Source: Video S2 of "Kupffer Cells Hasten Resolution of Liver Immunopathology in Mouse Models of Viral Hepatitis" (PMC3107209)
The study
The authors transfer virus-specific effector CD8 T cells into transgenic mice whose hepatocytes replicate hepatitis B virus (HBV), with or without depleting Kupffer cells (resident liver macrophages) using clodronate liposomes, and follow T cell behaviour and liver disease.

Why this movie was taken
It is the saline (NaCl) control, with Kupffer cells not depleted, for comparison with a clodronate-treated mouse. Saline was given 3 days before imaging. About 5 minutes before filming, 5×10^7 HBV-specific effector CD8 T cells labelled with CFSE (green) were infused through a tail vein catheter. Kupffer cells and vessels carry no stated label. The exteriorised left liver lobe of an anaesthetised mouse was filmed by intravital fluorescence microscopy; the field is lobular liver sinusoids. Single panel; acquisition stated as 15 frames/s; the printed clock runs from 0.075 to 30.086 s. Scale bar 50 µm.

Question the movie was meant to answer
How do the transferred CD8 T cells behave in the liver sinusoids of a control mouse over this period?

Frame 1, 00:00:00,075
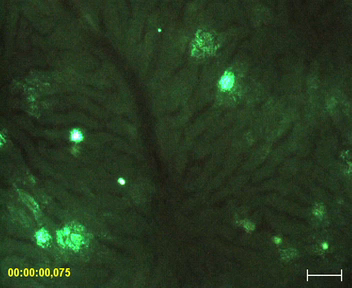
The system is the liver lobule's microcirculation, where slow, low-pressure blood runs between plates of hepatocytes through sinusoids barely wider than a leukocyte and drains into hepatic venules. Hepatocyte autofluorescence probably gives the dim background, and unlabelled blood, which absorbs light, leaves the vessels dark: fine sinusoids converge on a broad branching trunk, probably a central (draining) venule. Sinusoidal endothelium is fenestrated, so in other work T cells have been shown to reach hepatocyte antigen from inside the vessel. Kupffer cells sit in these same channels, unlabelled here, and should be intact after saline.

The experiment asks whether infused HBV-specific effector CD8 T cells pass through, pause or lodge when these macrophages are present. About five minutes after infusion, CFSE-labelled cells have already reached the lobule by the arterial and portal supply. Compact bodies of roughly 5–12 µm fit single T cells. Brighter bodies of about 20 µm could be small clusters or cells blurred by overlying tissue, and the speckled patches of 40–50 µm are probably deeper cells whose light is scattered by hepatocytes, though aggregates or CFSE material taken up by phagocytes remain possible. Most signal lies among the sinusoids rather than in the venule. One frame cannot separate arrested cells from flowing ones.

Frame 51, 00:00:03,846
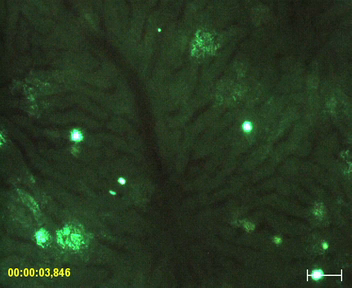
The transferred CD8 T cells now separate into two groups: some hold their place against the flow, others are carried through the sinusoids at blood speed. One labelled body, about 120 µm upstream of the trunk at the start, covers some 80 µm in the first 0.6 s at roughly 100-130 µm/s, then speeds up to about 270 µm/s as it reaches the dark channel and is gone by 1.1 s. A second crosses the same territory at roughly 70-85 µm/s, and a slender one passes an arrested neighbour at about 100 µm/s. That is far too fast for crawling, so flow must carry them. Their convergence on the trunk, and the first cell's acceleration into it, support its being a central venule. The slender shape may reflect squeezing, though motion blur adds length.

The second body sharpens from a faint streak through a broad patch to a compact spot as it travels, supporting the idea that patches are deeper single cells. Most other labelled bodies stay fixed for 3.8 s. Adhesion, physical trapping or contact with Kupffer cells could hold them; unlabelled macrophages leave this undecided.

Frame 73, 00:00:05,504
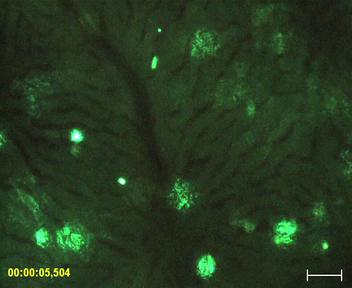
Flow keeps delivering CFSE-labelled T cells from several sides of the lobule toward the central venule, while an arrested group stays put. One cell covers roughly 130 µm toward the trunk at about 100 µm/s, then barely advances for the last 0.3 s beside it. As it goes, its compact 15 µm signal spreads into a dim, speckled 40 µm patch, probably because it dives deeper toward the venule; a sideways halt would then be partly descent, though a brief pause is possible. This makes aggregates a poorer explanation for the patches.

A second cell drifts in unevenly at about 55 µm/s and overlies an arrested cell without dislodging it, so they may lie in different sinusoids or depths. A third, slender cell runs at about 160 µm/s past another fixed one; motion blur could supply half its length. Such variable speeds fit a branching network with unequal resistance. The remaining bodies hold position, so their retention resists ongoing perfusion.

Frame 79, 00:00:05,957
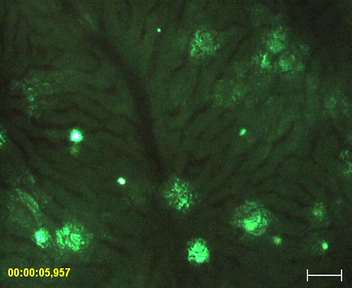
The slender CD8 T cell now enters the draining trunk, where blood flow sweeps it away. It goes from about 200 µm/s in the feeding sinusoid to roughly 600 µm/s as it turns down the trunk, then dims and is gone within 0.45 s. Many sinusoids emptying into one vessel would produce that acceleration, so the trunk is very probably a central venule. At this speed its lengthening is mostly motion blur.

Other T cells still travel more slowly in the sinusoids. The drifting cell slides on at about 100 µm/s, uncovering the arrested cell it had overlain, still in place, and then overlaps another. One below approaches the venule at about 50 µm/s, and several diffuse patches brighten upstream, probably newly arriving deeper cells.

The patch beside the venule barely moves, with similar blur, until a slight final shift. This favours a real pause of about 0.7 s over the continuing descent I suggested; adhesion or a narrow outlet could cause it.

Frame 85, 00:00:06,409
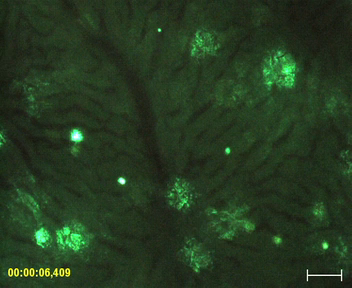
Flow carries CD8 T cells on toward the central venule, and some probably sink out of focus as they near it while others stop short. The drifting cell slides off the fixed cell it overlay, at roughly 75 µm/s, and its signal spreads and fades into a ragged patch. The cell below barely advances sideways but widens and dims over the same interval. Both changes fit cells descending with the outflow through deeper channels, though neither is seen to enter the trunk. In a shallower sinusoid, a compact cell keeps its focus and runs about 35 µm toward the venule at a similar speed.

Upstream, the separate glowing foci gather within about 0.2 s into one round, brighter patch that then holds still. Probably this is one cell rising nearer the surface and pausing; several cells meeting remains possible. The patch beside the venule also stays, its speckle unchanged, extending its pause to about 1.1 s and strengthening the case for real retention over descent.

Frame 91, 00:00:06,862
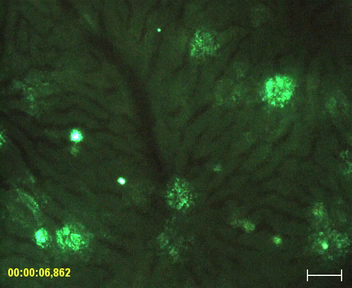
CD8 T cells keep alternating between brief holds and release into flow, and this time a held cell breaks free. The bright upstream patch stays put until about 6.56 s, then moves as one body toward the venule, some 25-30 µm in 0.3 s (roughly 90 µm/s), while rounding up and tightening. That favours one cell, or a cell cluster moving together, over several cells meeting by chance; probably a narrow sinusoid or weak adhesion yielded to the flow behind it.

Nearer the venule, the compact cell runs at about 70-80 µm/s, slows sideways, then loses most of its signal in one frame, which fits a turn downward into a deeper channel. The ragged patch disappears, leaving the fixed cell beside it in place, and the cell below shifts about 40 µm toward the trunk as it fades. At the lobule's far side, a diffuse newcomer spreads around another fixed cell without moving it.

The patch beside the venule has now held for about 1.6 s, so even that cell is retained against active drainage around it.

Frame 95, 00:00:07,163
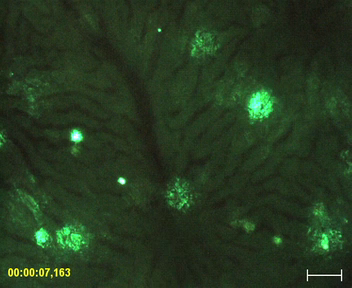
Sinusoidal flow keeps carrying the freed CD8 T cell, or the group moving as one, toward the central venule. It covers about 35 µm in 0.3 s, in uneven steps averaging roughly 110 µm/s, along a slightly bent path, as expected in branching sinusoids. It stays in one piece while its signal narrows, probably by rising nearer the surface; one cell still fits best, but a tight cluster is not excluded.

Closer to the trunk, the dimmed compact cell is not simply turning down in place: its weak signal drifts on another 20-25 µm or so toward the outlet as it fades, so it probably descends obliquely with the draining blood. The diffuse cell below vanishes within one 75 ms frame, suggesting capture by fast venular outflow, though its exit is not seen.

At the lobule's far side, the newcomer tightens over the fixed cell without displacing it. The patch beside the venule has now held for about 1.9 s, so retention and passage continue side by side.

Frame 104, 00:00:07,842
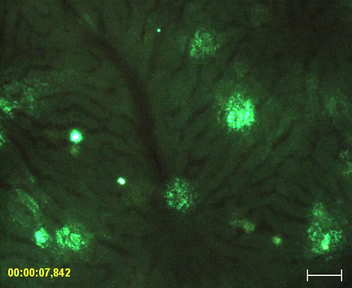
The freed CD8 T cell, or tight group, loses speed and stalls in its sinusoid well short of the venule. It travels at roughly 120 µm/s for the first 0.15 s, slows, and then barely moves from about 7.39 to 7.62 s while neighbouring sinusoids still look perfused. Flow alone would probably not stop it so abruptly, so a tight bend or branch, transient adhesion or contact with an unseen Kupffer cell could be responsible. Its signal then spreads by several micrometres on the venule side and becomes more speckled. This could be the cell edging onward and sinking deeper, or a second weakly lit cell beneath it; it is not yet a clear release.

At the lobule's edge, on the other side of the venule, a labelled patch brightens over the last 0.2 s, probably a newly delivered cell. The patch beside the venule has now held for about 2.6 s, and the compact arrested cells also remain, so brief stalls and longer retention coexist.

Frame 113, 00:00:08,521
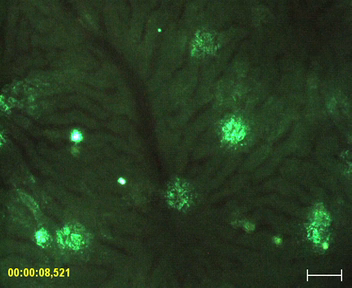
The stalled CD8 T cell, or tight group, resumes its passage toward the central venule, but far more slowly than before. It covers about 30 µm in 0.68 s, creeping at first and then averaging roughly 50 µm/s, less than half its earlier speed. Adhesion that only partly restrains it, or a tight, poorly perfused sinusoid, would probably produce such slow progress; flow still seems to drive it, as T cells crawl at only micrometres per minute to tens of micrometres per minute. Its signal tightens again, so the earlier spreading was not steady sinking. A weak glow left upstream may be a second, deeper cell.

At the lobule's far side, the newcomer's signal slides partly off the fixed cell and joins a fainter patch above it, possibly another arrival. The fixed cell stays put, again suggesting a separate channel or depth. The patch beside the venule has now held for about 3.3 s, and the compact arrested cells have not moved, so retention persists while delivery continues.

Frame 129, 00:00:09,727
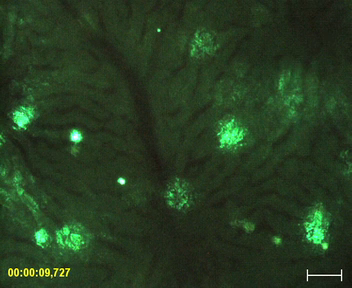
Two CD8 T cells have slowed almost to a stop while blood flow brings in others from both sides of the lobule. The freed cell, or tight group, edges forward only about 4 µm early on and then holds for roughly a second, so its slow progress was the approach to a second stall. Repeated stopping along one sinusoid probably reflects successive narrow points or intermittent adhesion, perhaps to unseen Kupffer cells.

On the other side of the venule, the edge patch is joined by a second bright focus about 25 µm away, and by 9.73 s the signal has gathered into one compact patch that shifts only about 10 µm after 8.9 s. This is probably one cell rising toward the surface and slowing, though two cells could contribute. Below it, newly arriving label spreads inward beside a dark channel from about 9.35 s, while a diffuse, streaked signal, probably deep cells, appears across the lobule.

The patch beside the venule has now held for about 4.5 s, and the compact arrested cells stay put despite this delivery.

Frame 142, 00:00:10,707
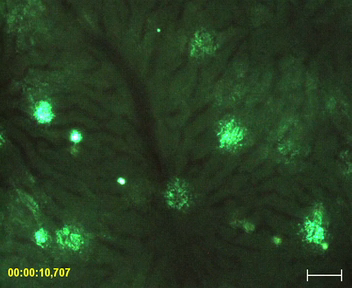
Blood flow carries the CD8 T cell that had slowed across the venule back into motion, while the freed cell, or tight group, stays stalled. The moving cell covers about 30 µm toward the venule, starting near 20 µm/s and briefly exceeding 50 µm/s. Its signal becomes rounder, brighter and more compact, probably because it rises nearer the surface, so one cell or a tight cluster fits better than two unrelated cells. Gradual release from a narrow segment or weak adhesion could explain this.

On the other side, the diffuse streaked label gathers into one rounded patch by 10.18 s, then fades after travelling roughly 75 µm unevenly past the stalled cell. This is probably one deep cell approaching and then leaving focus.

Below the reactivated cell, incoming label disperses and fades, leaving fixed faint streaks; these are probably tissue lit by a sinking cell, not lodged cells.

The venule-side patch has held about 5.5 s and the freed cell roughly 2 s, so retention is site- or cell-specific despite perfusion.

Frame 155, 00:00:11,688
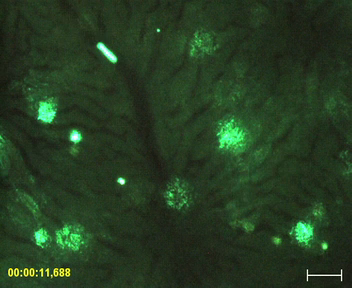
Blood flow sweeps another CD8 T cell into the draining trunk from its upper end. The cell appears as a diffuse patch, tightens to a roughly 10-15 µm body while still travelling, and speeds up from about 100 to 170 and then about 340 µm/s as it joins the dark channel. This strongly supports a patch being one deep cell, here probably rising toward the surface; its final 38 µm rod shape is mostly motion blur.

Elsewhere passage is slower. The cell across the venule advances only about 6 µm, then stalls again by 11.0 s. At the lobule's far side, the newcomer slides about 16 µm toward the venule and tightens, uncovering the fixed bodies it overlay, as expected if they occupy separate sinusoids or depths. Between them, faint label drifts venule-ward without sharpening, probably another deep cell.

The freed cell, or tight group, has now stalled for about 3 s and the venule-side patch for 6.5 s, despite fast drainage nearby.

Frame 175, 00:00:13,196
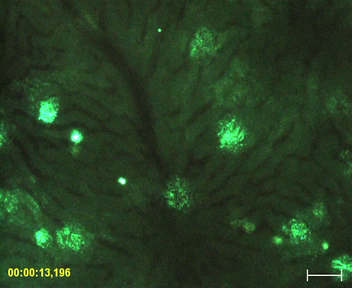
The central venule is draining several CD8 T cells at once, at uneven speed. The rod-shaped cell enters the trunk at roughly 240-340 µm/s, slows to about 80 µm/s near 12.0 s, when it also looks compact, regains about 325 µm/s, slows again and finally exceeds 400 µm/s as it passes the venule-side patch. Changing inflow from side sinusoids or brief wall contact could cause this. Beyond the patch its signal spreads into speckles in the lower trunk and fades by about 13 s, probably as it sinks in the widening vessel. A fainter, probably deeper cell follows the same route, speeding up from about 200 to over 300 µm/s.

From the far side, diffuse label flows past the venule-side patch at around 200 µm/s toward the lower trunk. The patch does not shift as either cell goes by, so that outlet region is perfused and its cell is truly retained, now for about 8 s.

The far-side newcomer advances only about 10 µm, slowing as its signal dims, probably as it sinks. Another cell arrives behind it by 13.2 s. The freed cell or group (about 4.5 s) and the cell across the venule (about 2.2 s) remain stalled.

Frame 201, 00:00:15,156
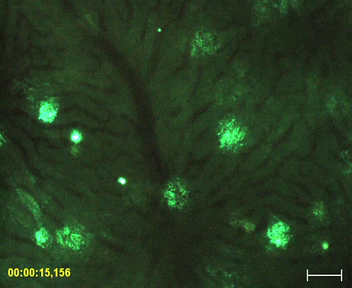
Blood flow keeps draining deep CD8 T cells past held ones, and the far-side newcomer is released after a long stall. It creeps only about 9 µm until 14.85 s, then covers about 20 µm toward the venule in 0.3 s (roughly 65 µm/s), brightening and tightening. A gradual loss of adhesion or squeezing through a narrow point would fit this stop and release; its earlier dimming was therefore not sustained sinking.

Meanwhile, the cell that entered behind it overtakes it, travelling roughly 175 µm at 50-130 µm/s toward the lower trunk before spreading and fading. It probably uses a separate sinusoid, so the newcomer's hold looks local rather than a loss of perfusion across the area.

Another diffuse, probably deep cell passes the stalled freed cell at about 180-200 µm/s, streaks over the venule-side patch at 14.18 s and is gone by 14.48 s. The patch shifts only about 3 µm after roughly 10 s; the freed cell (about 6.5 s) and the cell across the venule (about 4 s) stay held.

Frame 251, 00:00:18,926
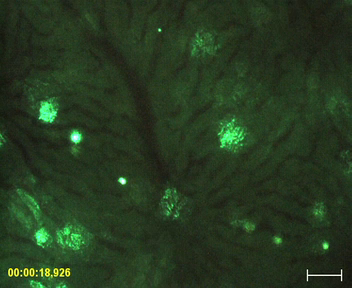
Blood flow carries off the far-side newcomer, and the long-held CD8 T cell beside the venule starts to yield as another cell sweeps past it. The newcomer covers about 47 µm toward the lower trunk at roughly 80 µm/s, spreads into a diffuse patch by 15.76 s, and leaves only faint streaks at 16.44 s, probably as it sinks with the outflow. The fixed bodies it overlay reappear in place.

The venule-side patch creeps only about 5 µm until 18.32 s, and does not shift when a cell streaks down the trunk beside it at about 18.0 s. A diffuse, probably deep cell then arrives from the opposite side, slides over a compact arrested cell without dislodging it, meets the patch's edge at 18.5-18.7 s and drains into the lower trunk. In those same frames the patch moves about 9 µm toward the outlet and dims. A push or a change in local flow may have loosened it, although the two could lie at different depths and adhesion may simply be weakening. Full release is not yet seen.

The freed cell (about 10 s) and the cell across the venule (about 8 s) still hold, so retention can outlast many passages.

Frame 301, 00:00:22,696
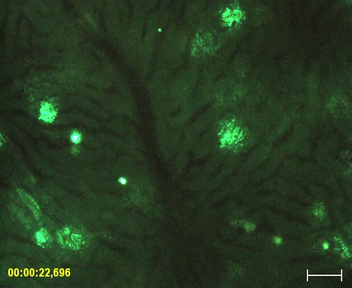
The CD8 T cell beside the central venule finally leaves after being held for about 15 s, so its arrest was reversible. Its speckled signal barely moves until 20.81 s, shifts about 25 µm toward the lower outlet by 21.41 s, edges on another 8 µm or so, then blurs abruptly at 22.24 s and is gone by 22.4 s. This supports weakening anchorage. Release in steps would fit adhesion giving way or a cell squeezing through a narrow outlet. The sudden blur suggests that flow then swept it off, although sinking out of focus could also hide it.

Upstream of the stalled freed cell, a diffuse newcomer appears by 19.8 s, drifts roughly 30 µm and brightens as it compacts, then hardly moves after 21.41 s. Perfusion therefore delivers a new candidate for retention as an old one departs. Other label enters briefly along the lobule's far side.

The freed cell or group (about 14 s) and the cell across the venule (nearly 12 s) remain held, and the compact bodies stay in place, so dwell time varies widely between cells or sites.

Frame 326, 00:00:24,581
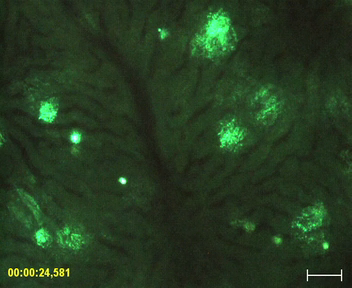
Blood flow delivers CD8 T cells into both sides of the lobule, but several slow after a quick entry. The newcomer upstream of the freed cell resumes movement, so its hold was brief: it covers about 20 µm in 0.6 s, then advances at only about 10 µm/s as its bright signal overlaps a dimmer patch that stays put. From 23.2 s more diffuse label gathers around both, so at least one further, probably deeper, cell is entering the same spot; a small signal separates on the trunk side from about 24.3 s and moves away. A narrowing or weak adhesion could slow the newcomer; the overlap does not prove contact, since the cells may lie at different depths.

At the lobule's far side, label enters at roughly 50 µm/s, passes over a fixed compact cell without dislodging it, then nearly stalls. Flow has not stopped throughout the tissue: after 23.98 s a diffuse signal gathers beside the freed cell and moves about 20 µm in 0.3 s, probably a deep cell rising toward the surface.

The freed cell or group (about 16 s) and the cell across the venule (over 13 s) stay held, so slowing and retention remain local.

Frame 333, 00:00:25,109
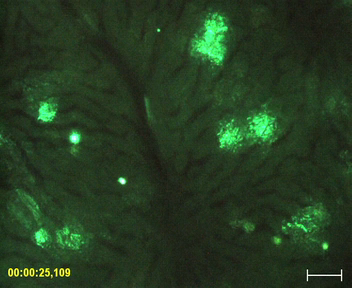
Blood flow sweeps one CD8 T cell from a feeding sinusoid into the central venule while others advance more slowly or stay held. It starts as a small diffuse signal beside a tiny fixed spot, sharpens into a slender body, and runs at about 150-170 µm/s. It then accelerates to roughly 275 and nearly 400 µm/s as it joins the trunk, where inflow from many sinusoids combines. Its final lengthening and dimming are largely motion blur.

The deep cell beside the freed cell covers about 35 µm at roughly 65 µm/s, brightening and tightening, which supports its rise toward the surface. The two signals now nearly touch, but the freed cell is not displaced, so contact is unproven. Upstream, the newcomer's bright signal shifts 10-15 µm further over the dimmer patch, and the far-side label spreads about 15 µm toward the venule as it dims, probably slow onward movement.

The freed cell or group (about 16.5 s) and the cell across the venule (about 14 s) remain held despite this rapid drainage.

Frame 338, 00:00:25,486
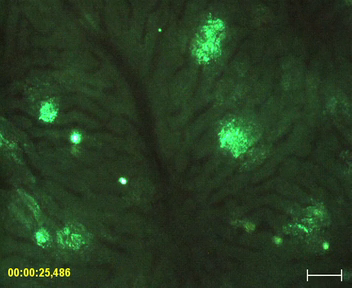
Blood flow carries the mobile CD8 T cell onto and across the freed cell, or tight group, without knocking the held signal loose. The two patches merge into one oval as the mobile signal travels some 30-40 µm in 0.38 s, at roughly 100 µm/s and unevenly. By 25.49 s it lies partly on the held cell's venule-facing flank. The held signal's venule-side edge and speckle stay where they were, so the two probably occupy separate channels or depths, although a shared narrow point is not excluded. The mobile cell's own light weakens as it crosses, and faint label spreads on the lower flank, probably because it is sinking.

Upstream, the newcomer's brighter lobe slips another 5-10 µm venule-ward, blending into the dimmer patch. In the trunk, the slender cell appears as a faint smear about 55 µm further on (roughly 700 µm/s) and is gone by 25.26 s. The cell across the venule stays held, now for about 14.5 s, so fast drainage still bypasses retained cells.

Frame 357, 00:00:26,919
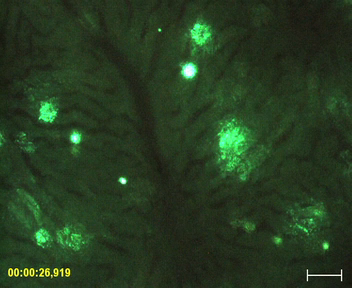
The mobile CD8 T cell stops on the venule-facing flank of the freed cell, and upstream a bright cell slips free. The mobile signal covers its last 15 µm or so by about 25.8 s and then keeps one position, so a second cell, or tight group, is now held at or just beneath this site; contact remains unproven. From about 26 s a separate, very diffuse glow, probably a deeper cell, flows in from upstream and spreads over both by 26.9 s.

Upstream, the overlapping signals resolve into a leading body, a trailing bright body and, faintly beneath the latter, the old dim patch with its speckle unchanged. The leader travels about 30 µm venule-ward, first hesitating and then reaching roughly 40 µm/s, and tightens into a bright, round body, probably by rising toward the surface. The trailing body is brighter than the dim patch and sits upstream of it, so it is probably another arrival or the other half of a cluster. Which of the two was the first newcomer is uncertain.

Perfusion continues: a compact cell crosses the lobule's edge toward the lower trunk at 70-125 µm/s and leaves. On the opposite edge, faint label moves inward, then pauses. The freed cell's site still holds signal (about 18 s), as does the cell across the venule (about 16 s).

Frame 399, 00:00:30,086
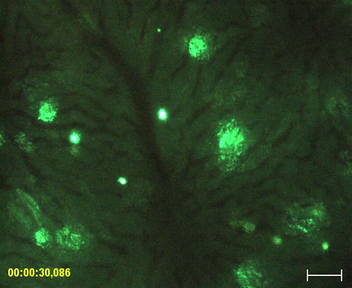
Blood flow carries the leading bright cell almost to the central venule, where it stops short of draining. It travels at about 75, then 50 µm/s, slows sharply and holds from about 28.1 s to the end, within roughly 10-15 µm of the trunk. It tightens as it goes, favouring one cell with glare over a cluster. The trailing bright body stays put until 28.8 s, then moves about 19 µm venule-ward within 0.5 s and stops again, now over the old dim patch.

At the freed cell, the deep diffuse cell passes on: its signal lies about 75 µm nearer the lower trunk at 27.45 s and then fades. The mobile cell does not leave with it. Label still covers the venule-facing flank at the end, and the site stays about twice as bright as before that cell came, so it has been held some 4 s beside the freed cell (about 21 s). Another cell crosses below at 60-95 µm/s.

The cell across the venule (about 19 s) still holds, and the compact bodies remain at their sites. In this control liver, CD8 T cells therefore range from rapid transit to repeated stalls and lasting arrest; whether Kupffer cells cause the holds cannot be judged without the depleted mouse.

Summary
Blood flows through narrow sinusoids between hepatocyte plates into a central venule, carrying CFSE-labelled CD8 T cells in from several sides. Some labelled bodies keep their sites for all 30 s. Others travel at roughly 50-200 µm/s, too fast for crawling, and speed up to several hundred µm/s on entering the venule (1.0, 5.5-6, 11.5-12.7, 17.5-18 and 25 s). Two slender cells 19 s apart use the same feeding sinusoid.

Between these extremes, cells stop and restart. One cell or tight group breaks free at 6.56 s, stalls twice, and from about 8.7 s holds for some 21 s. A second cell slides over it at 25.1-25.8 s and stops on its venule side; the site then stays about twice as bright to the end, while a deeper cell passes at 26-27.6 s. A cell across the venule holds from 11 s. A venule-side patch holds for about 15 s, yields in steps and is gone by 22.4 s. Late in the film a bright cell stops just short of the venule at about 28.1 s. Nearby passage continues throughout, so local adhesion or narrowing probably causes the holds.

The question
Partly answered. Transferred CD8 T cells show mixed behaviour in the control liver: rapid transit, stop-and-go movement, reversible holds of seconds, and retention outlasting the movie. The 0.075 and 30.086 s frames show the fixed bodies. The 6.862, 10.707 and 22.696 s frames show the freed cell moving and then holding, and the venule-side patch present and then gone.

Thirty seconds cannot separate lasting adhesion from long pauses, and the frames show neither antigen recognition nor exit into tissue. Large patches are probably deeper single cells, but some could be clusters, so counts are uncertain. Held patches also dim without moving, so dimming alone does not show that a cell sinks. Kupffer cells are unlabelled, and the clodronate movie also contains both fixed and flowing bodies, so their role needs counts across many fields and mice.

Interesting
1. Moving cells stop where others already sit: one halts beside the freed cell by 25.8 s and stays, and a bright body pauses just upstream of a dim patch, then stops over it (26.5-29.3 s). Some sinusoid segments may be preferred stopping sites, through narrowing, adhesion molecules or Kupffer cells; in other work, effector T cells first dock on platelets adhering in liver sinusoids (PMC7527534). Confidence is low, since depth overlap could mimic it and a deep cell passed the freed cell without stopping. Test: confocal imaging with labelled Kupffer cells, platelets and plasma, mapping repeated stops with and without adhesion blockade.

2. The venule-side patch first shifts, by about 9 µm, just as a deep cell brushes past at 18.5-18.7 s, then jumps about 25 µm near 21 s with no such neighbour seen. A passing cell may loosen a held one, or anchorage may weaken by itself. The steps are fairly sure, the cause is not. Test: fast volumetric imaging of membrane-labelled cells with integrin or platelet blockade.

3. The fixed bodies may be of two kinds. Two compact bodies creep about 2-3 µm in 30 s while the tissue stays still, roughly 4-7 µm/min; CD8 T cells in mouse liver crawl at 2.7-9.3 µm/min in other work (PMC3743839). In contrast, a spot under 5 µm and some far-side bodies that emit at longer wavelengths shift by only about 1 µm or less. They could be autofluorescent pigment or engulfed CFSE debris; confidence is moderate, since slow creep is near the measuring limit. Test: image before infusion, compare spectra, follow for several minutes, and add T cell and macrophage markers.

